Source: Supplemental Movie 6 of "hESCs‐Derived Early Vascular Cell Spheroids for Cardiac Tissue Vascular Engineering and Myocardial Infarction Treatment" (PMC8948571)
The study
The authors 3D-bioprint centimetre-scale cardiac patches from heart muscle cells (cardiomyocytes) in a fibrin-based hydrogel strung across a 1 × 1 cm plastic (PCL) frame, with or without early vascular cells (EVCs) derived from human embryonic stem cells.

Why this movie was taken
It shows a patch printed with cardiomyocytes only, from 2-day-old rats, at 10 million cells per mL of gel. It is the counterpart of another movie of a patch that also contains EVC spheroids. Epinephrine (200 nM) was added to all patches after 3 days of culture. The view is a single panel without a fluorescent marker, apparently transmitted light; the orange-brown colour is not a label. Scale bar 100 µm. Age of the patch, frame interval and real duration are not stated for this movie, and no clock is printed. The file has 605 frames, of which only about 206 are distinct, so many are repeats.

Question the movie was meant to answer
Does the printed tissue show any activity of its own in culture, and if so, how is it distributed over the field and over time?

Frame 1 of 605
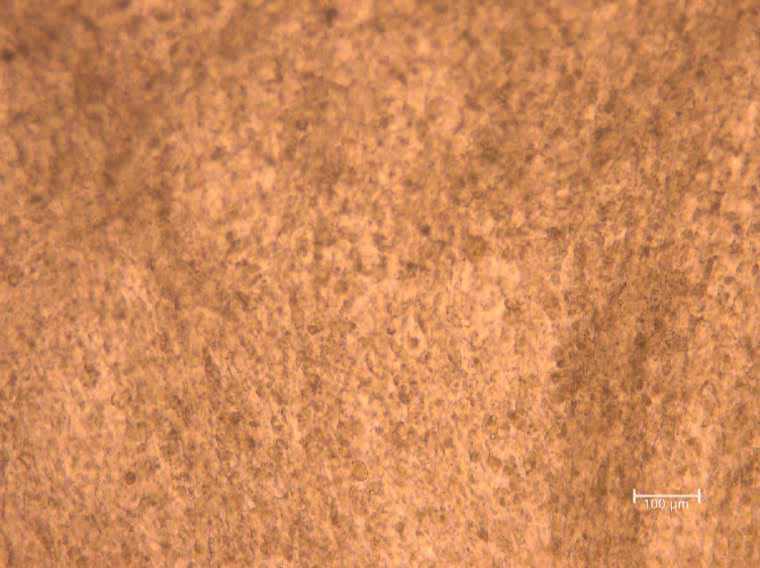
The patch is a dense, three-dimensional population of newborn rat heart cells held in fibrin, and a single frame cannot say whether it is resting or contracting. Many cells still look rounded, roughly 10–20 µm across. Others, mainly in the lower half, seem drawn out along a faint common grain, which probably reflects spreading along fibrin under tension from the frame. Darker zones, such as the one in the close-up, probably hold more cells or thicker gel; cells at several depths overlap, so individual borders and sarcomeres cannot be resolved.

Neonatal cardiomyocytes are known to fire spontaneously. Each action potential admits calcium through L-type channels, which triggers further release from the sarcoplasmic reticulum, and the myofilaments shorten. Where connexin gap junctions join neighbours, the excitation spreads and cells beat together; poorly coupled cells twitch independently. Fibrin and the frame resist shortening and help the tissue recoil. Epinephrine, acting through β-adrenergic receptors and cAMP, normally raises rate and force, although patch age here is unstated.

The test is therefore whether material in this patch moves and returns repeatedly, and whether it does so as one sheet or in isolated spots. With no EVCs printed, any beating must come from the cardiac cell preparation itself.

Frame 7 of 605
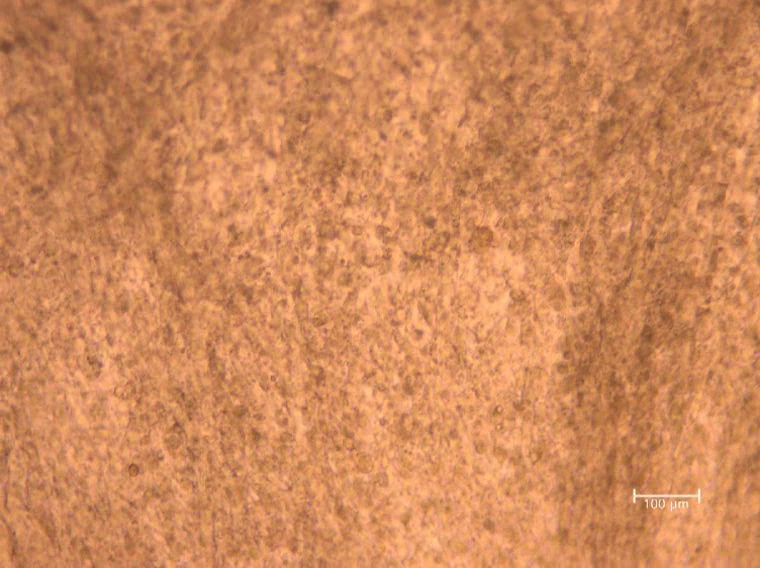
The heart tissue makes a fast shared stroke, and a contraction is the likeliest cause. Cells at the centre and lower left travel about 14 µm and those in and beside the dark zone about 18 µm, roughly a cell width or more, while keeping their neighbours. The first part of the stroke runs mainly along the grain and the second swings further sideways toward and beyond the dark zone; nothing has returned yet. Cells near the upper edge move about 11–12 µm along the grain but only 1–4 µm sideways, which points to deformation and not pure sliding. The dark zone blurs while cells near the upper edge sharpen, so the tissue probably also moves or tilts in depth.

Shortening myofilaments would pull on fibrin, and the gel could carry that pull to cells that are not contracting themselves. Shared motion therefore does not prove gap-junction coupling, and the active cells may lie outside the field. Stage drift or a bump could look similar; recoil and repetition would argue for beating.

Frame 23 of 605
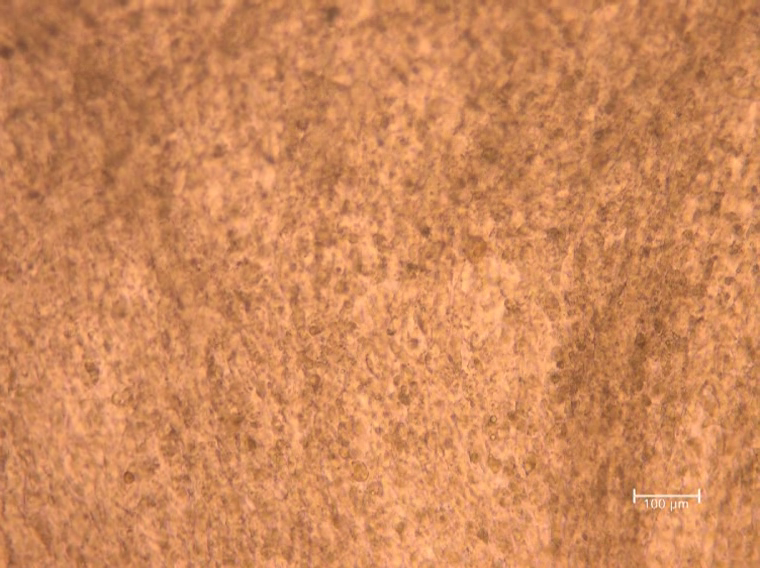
The heart tissue completes its first stroke, recoils, rests briefly and then begins to move the opposite way, so a full contraction cycle is already visible. The stroke peaks just after frame 7, with the dark zone about 10 µm sideways and 14 µm along the grain from where it later settles. The tissue then slides back over roughly eight frames as the rounded cells beside the dark zone sharpen. Such a return fits crossbridges detaching while stretched fibrin recoils.

After a short rest near frame 17, cells everywhere shift about 4–6 µm away from the dark zone. This second movement is almost the same size across the field, so the visible tissue is hardly deformed and is probably being carried by cells contracting outside it. The tissue at frame 1 lay on this same far side of rest, so the first stroke began from an already displaced patch. The focus change follows the displacement, as expected if the patch flexes in depth, and no spot twitches independently.

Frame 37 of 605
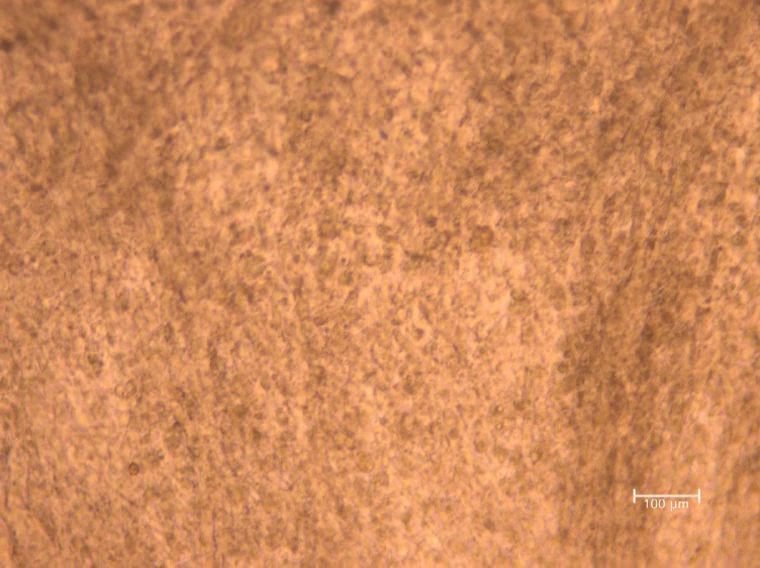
The heart tissue shows the order of events within a beat: a preliminary pull away from the dark zone, then a fast main stroke toward and beyond it. The preliminary displacement holds at about 5 µm until frame 27. The dark-zone side then turns back while the corner farthest from it keeps moving, reaching about 9 µm along the grain by frame 29. Around this handover, neighbouring cells in that corner draw closer by a few per cent in area. Local shortening there would do this, and neither stage drift nor simple refocusing readily explains it.

The main stroke follows abruptly. By frame 37 the dark zone has moved about 20 µm from the preliminary position, the centre about 16–17 µm and the far corner about 10 µm, mostly along the grain. Two groups of cells contracting in sequence, one on each side of the visible tissue, could produce this order; a contraction crossing the patch is one version of that. The frames show the timing of movement but not the excitation behind it. Cells move with their neighbours, with no isolated twitching.

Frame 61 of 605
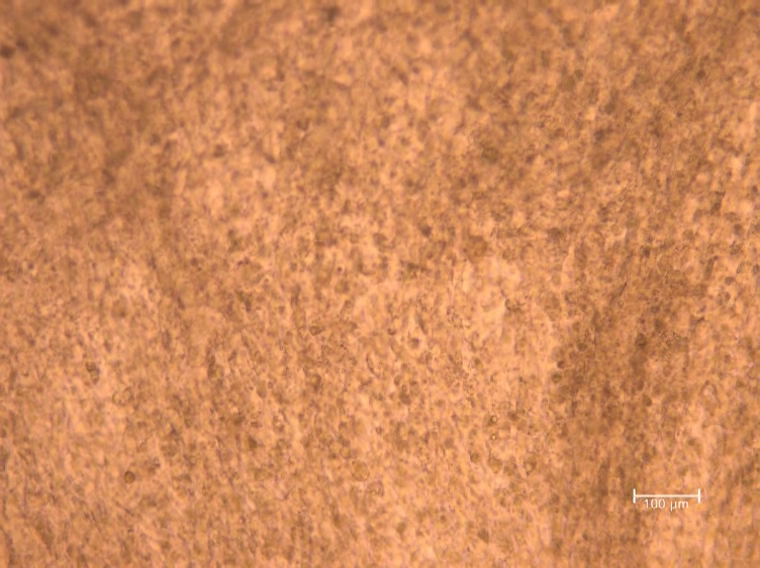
The heart tissue finishes its second stroke, recoils to rest and begins the preliminary pull of another beat. The stroke peaks just after frame 37, with the dark zone about 12 µm sideways and 15 µm along the grain beyond rest, the centre about 8 and 12 µm, and the far upper corner only about 2 and 8 µm. The return is largely over by frame 47, and rounded cells beside the dark zone sharpen as it proceeds. Detaching crossbridges and elastic fibrin probably drive it.

The tissue then rests, settling by less than about 1 µm. At the end all regions shift 3–5 µm away from the dark zone, almost equally, just as they did before the last stroke. The preliminary pull is thus a recurring part of the cycle and not a stray nudge. The gradient in the main stroke, with the sideways part fading away from the dark zone, again fits cells pulling in or beyond that zone against tethered gel. No cell twitches alone.

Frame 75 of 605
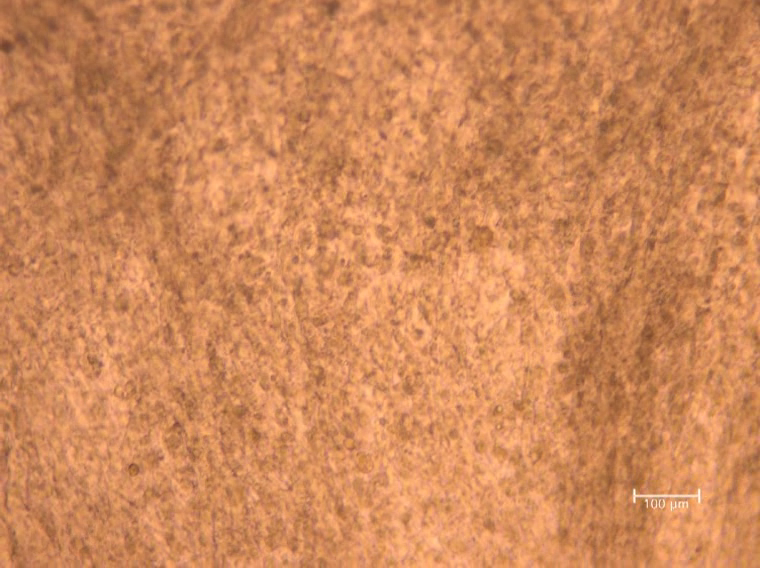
The heart tissue goes from the preliminary pull into another main stroke, repeating the order seen before frame 37. The displaced position, about 5 µm from rest, holds for several frames. The dark-zone side then turns back while the far upper corner keeps moving to nearly 10 µm along the grain, and only afterwards does that corner reverse. By frame 75 the dark zone lies about 7 µm sideways and 14 µm along the grain beyond rest, the centre about 3 and 10 µm, and the far corner about 4 µm along the grain.

The repeat makes a chance disturbance less likely: the same regions lead and lag, and the same side moves most. Near-simultaneous crossbridge force in or beyond the dark zone probably drives the main stroke, after cells on the other side have pulled first. The rounded cells smear and soften while the tissue travels, so part of their apparent drawing-out is motion within one exposure and not a change of cell shape. No cell twitches independently.

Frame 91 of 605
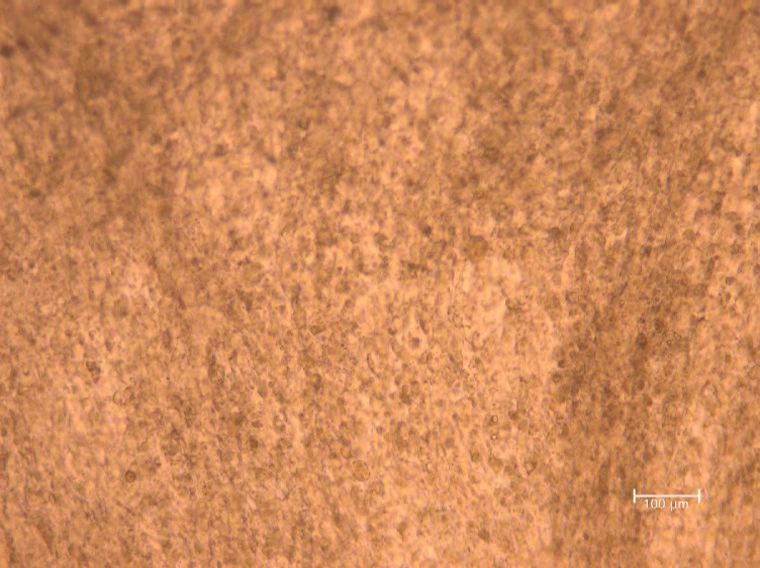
The heart tissue completes its stroke, recoils fully and starts the next beat almost at once. The peak comes just after frame 75, with the dark zone about 11 µm sideways and 15 µm along the grain from rest. By about frame 85 all regions are back at their resting places and the rounded cells along the dark zone are sharp again. This in-plane return, as complete as the return of focus, fits elastic recoil of fibrin once crossbridges detach and leaves no sign of lasting creep.

There is no real pause this time. From about frame 87 the tissue begins the preliminary pull away from the dark zone, reaching about 2 µm sideways and 3 µm along the grain by the end. It builds gradually, whereas the one ending at frame 61 jumped. A slower onset may mean that the cells which pull first were re-excited before they had fully recovered, but force is not measured here. Neighbouring cells keep their arrangement and none twitches alone; the sharing may be mechanical, electrical or both.

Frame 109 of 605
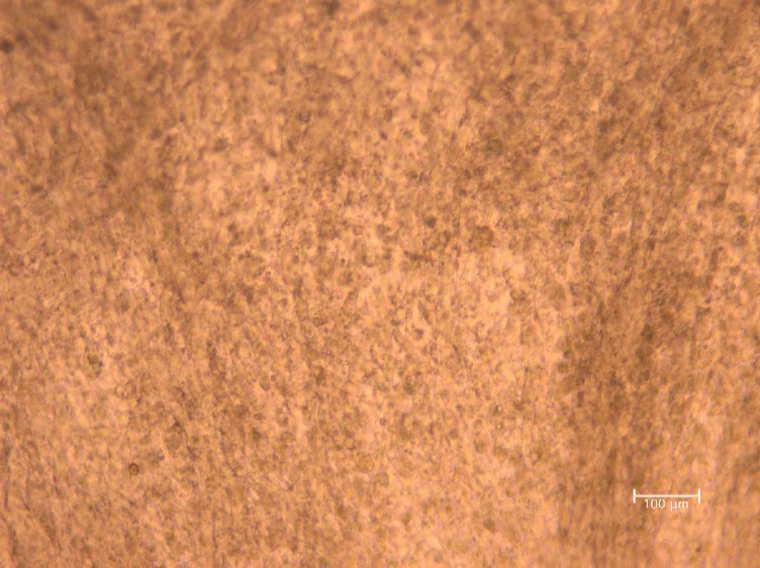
The heart tissue builds up the preliminary pull, hands over from one side to the other, and makes another main stroke. The pull reaches about 3 µm sideways and 5 µm along the grain at the centre by frame 95 and is held for a few frames. The dark-zone side reverses first while the far upper corner continues to about 9 µm, and the fast stroke then carries the dark zone about 8 µm sideways and 14 µm beyond rest along the grain. The centre ends about 3 and 10 µm beyond rest, and the far corner about 4 µm along the grain.

Strokes have so far followed each other every 30–38 frames, as spontaneous pacing would, though the frame interval is unknown and no rate in beats per minute can be given. The resting place is the one to which the tissue returns after each stroke; both the preliminary and the main displacements are departures from it, in opposite directions. No isolated twitching appears. Gel-borne pull could still account for some of the shared motion.

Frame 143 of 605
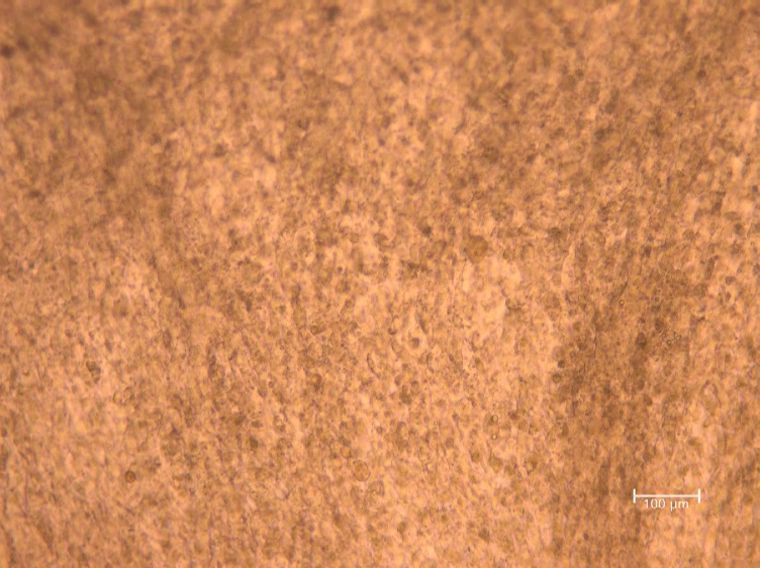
The heart tissue relaxes from its stroke and then takes its longest rest so far. The peak comes just after frame 109, and the return is largely over by frame 119. In known cardiac relaxation, SERCA and the sodium–calcium exchanger clear cytosolic calcium, crossbridges detach and stretched matrix recoils; here fibrin and its frame would supply that recoil. The dark zone travels back about 10 µm sideways and 14 µm along the grain, the far upper corner only about 5–6 µm, mainly along the grain, so the recoil retraces the uneven pattern of the stroke.

For about 20 frames cells then settle by only about 1 µm, and no patch of cells moves separately from its neighbours. At the very end the whole field shifts again, about 2 µm sideways and 2–3 µm along the grain away from the dark zone, the preliminary pull that has come before earlier strokes. The rest therefore ends in a new beat beginning. Shared movement still does not separate electrical coupling from mechanical pull.

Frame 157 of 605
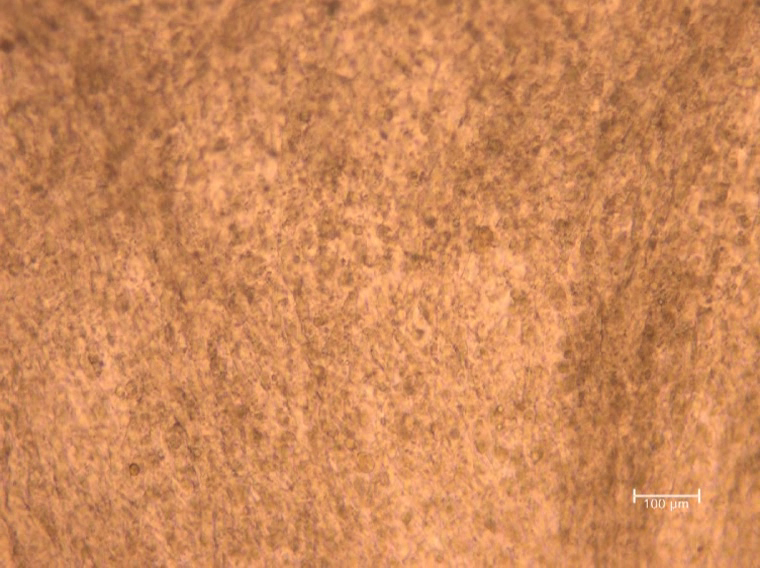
The heart tissue carries the preliminary pull into another main stroke. It does not start from rest: cells at the centre are first displaced about 4 µm sideways and 4 µm along the grain away from the dark zone, and the far upper corner reaches about 9 µm along the grain while the dark-zone side is already turning back. Most of the main displacement then follows within a few frames. Near-simultaneous calcium-triggered shortening in many cells would give so abrupt a rise, although calcium is not shown here.

Beyond rest, the sideways part grows from about 1 µm at the upper edge to 2–4 µm at lower left and centre and 8–9 µm in the dark zone, and the part along the grain from about 5 µm in the far corner to 14 µm. That gradient suggests that much of the visible tissue is pulled through fibrin by cells in or beyond the dark zone, though tilt could contribute.

This stroke comes about 46 frames after the last, longer than the earlier 30–38, and the tissue visibly rested in between, so the rhythm is not strictly regular. No cell twitches alone.

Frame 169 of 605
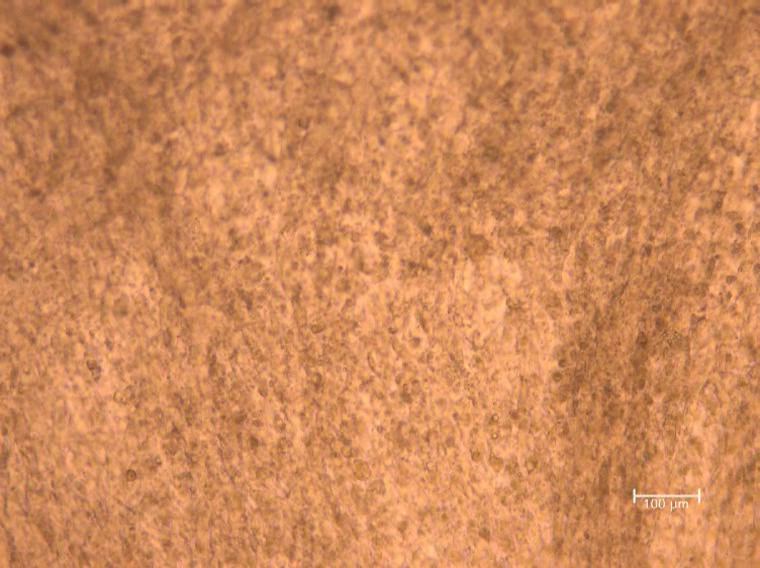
The heart tissue relaxes from the stroke at frame 157, closing another beat cycle. It lingers at the peak for a frame or two, slides back fastest near the middle of the interval, and slows as the rounded cells along the dark zone sharpen at their resting places. The return takes eight to ten frames, somewhat longer than the main stroke. In known cardiac muscle, relaxation often lags shortening because calcium must be cleared and crossbridges detach, and viscous fibrin would probably slow it further.

Displacement nearly reverses the preceding stroke: the dark zone returns about 10 µm sideways and 15 µm along the grain, the centre about 5 and 11 µm, and the far upper corner about 6 µm along the grain with almost no sideways part. The repeated gradient supports pulling centred in or beyond the dark zone; tilt remains possible. By frame 169 the tissue has already passed its resting place by 1–2 µm in the direction of the preliminary pull. It may be overshooting or starting another beat. No cell twitches alone.

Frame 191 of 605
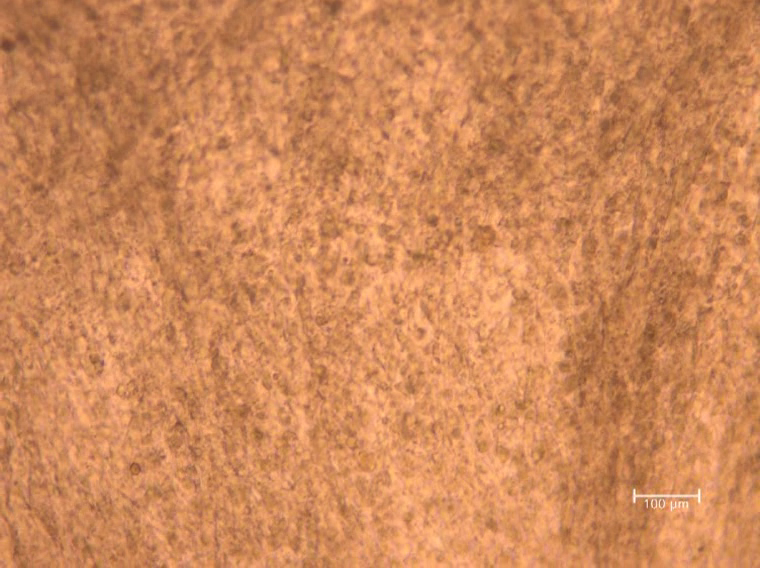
The heart tissue does not rest but runs straight into another beat. Cells at the centre drift about 3–4 µm sideways and 4 µm along the grain away from the dark zone by frame 175, and the displacement is briefly held. The dark-zone side then turns back while the far upper corner continues to about 8 µm, and the main stroke follows. The dark zone and the tissue beyond it smear diagonally, in the direction of travel, which is probably fast motion within one exposure. So abrupt a stroke fits many myofilaments shortening together after a shared calcium release, though these frames do not show calcium.

Beyond rest, cells end 6 µm along the grain in the far corner, 12 µm at the centre and 15 µm in the dark zone; the sideways part grows from 1–3 µm at the upper edge to 4–6 µm at lower left and centre and 11 µm in the dark zone. This beat follows the last by only about 34 frames, and its sideways swing at the centre is about half as large again. Incomplete recovery or calcium left over from the previous beat may contribute. No cell twitches alone.

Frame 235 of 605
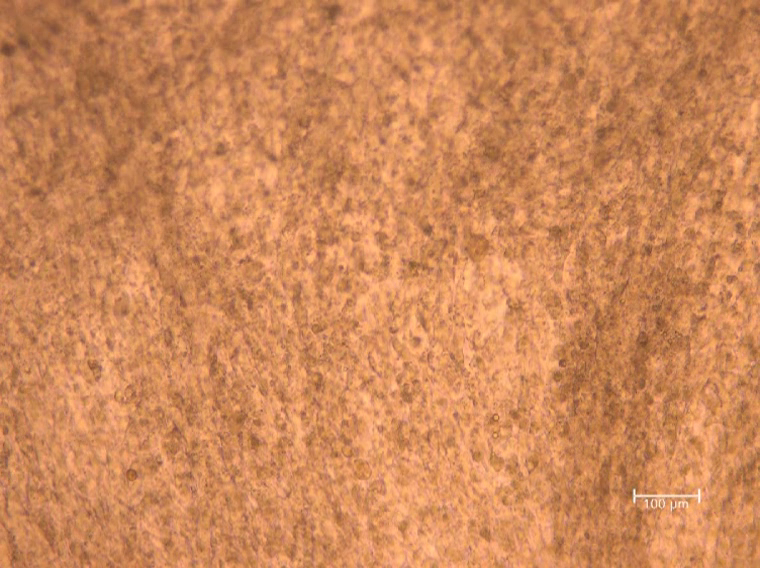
The heart tissue relaxes from the contraction at frame 191 and then stays at rest. The return is largely over by about frame 201, and rounded cells along the dark zone sharpen at their resting places. The displacement reverses the last stroke: about 11 µm sideways and 15 µm along the grain in the dark zone, 6 and 12 µm at the centre, and only 1–3 µm sideways at the upper edge. Detaching crossbridges and elastic fibrin probably produce this recoil.

The tissue then holds for more than 30 frames, settling by well under 1 µm, with no stroke anywhere in the interval. This is longer than the rest before frame 143, so the cells that set the pace are irregular here, pausing after two closely spaced beats. Pauses are also seen in neonatal rat heart cell cultures in other work [PMC4452796]. A stir of less than 1 µm at the very end may be the next beat starting. During the rest no group of cells moves apart from its neighbours, so visible activity is confined to the shared beats, whether sharing is electrical or mechanical.

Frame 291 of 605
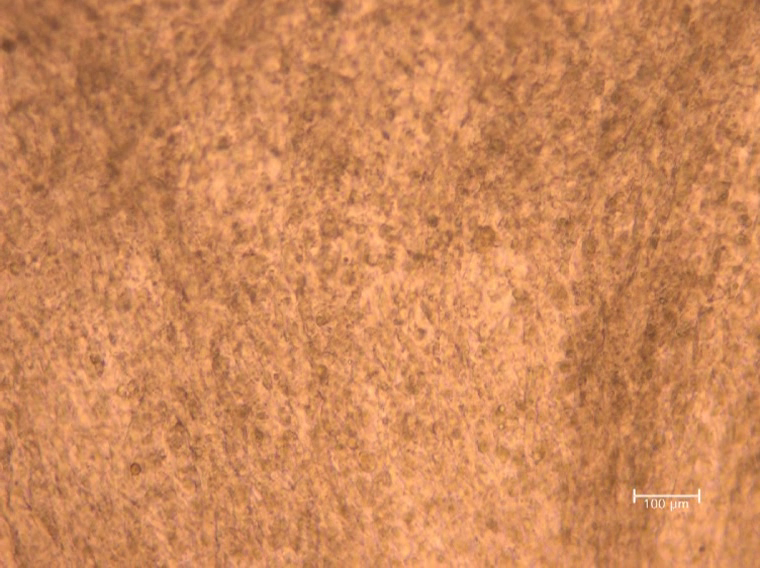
The heart tissue leaves its rest with two beats in close succession. The preliminary pull displaces cells about 4 µm each way by frame 245, the far upper corner reaches about 9–10 µm along the grain, and the main stroke peaks near frame 256. The diagonal smear in and beyond the dark zone just before that peak is the outward stroke in flight. The tissue is back near rest by about frame 267 but does not stay there: a second preliminary pull builds at once, and another stroke is near its peak at frame 291.

The two strokes are about 36 frames apart, whereas about 65 frames separate the first of them from the stroke at frame 191. The second beat is also larger sideways, about 12 µm in the dark zone and 7 µm at the centre against 10 and 4 µm. A close pair after a pause repeats what happened at frames 157 and 191, so the beats seem to be grouped. One known way is that a beat triggers an early follower through re-entry or a second pacemaking site, but the frames cannot identify the mechanism. So full a return between strokes argues strongly against stage drift. No cell twitches alone.

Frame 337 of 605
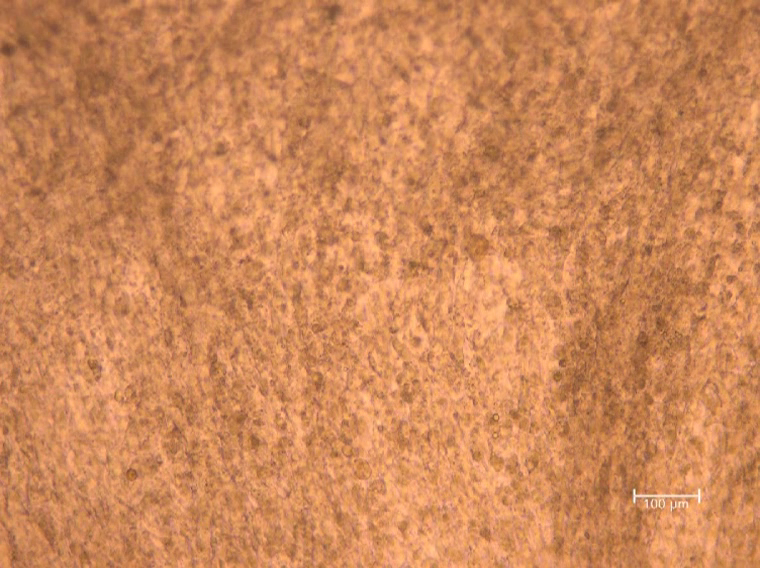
The heart tissue relaxes from the stroke at frame 291 and settles back into rest. The dark zone returns about 12 µm sideways and 15 µm along the grain, the centre about 7 and 11 µm, lower left about 5 and 8 µm, and the far upper corner about 2 and 6 µm. Most of this is over by frame 303, with a tail of small settling as rounded cells beside the dark zone sharpen. A recoil with a short slow tail fits crossbridges releasing stretched elastic fibrin, with viscous gel giving up the remainder.

The tissue then holds for more than 30 frames, moving by only a few tenths of a micrometre. No stroke occurs and no cell twitches alone. This is another long pause directly after a close pair of beats, matching the one after frame 191, so pausing after a pair looks like a feature of the rhythm. The pacemaking cells may need time to recover after a rapid follow-on beat, as overdrive of pacemakers does in other heart cells, but nothing here measures excitability.

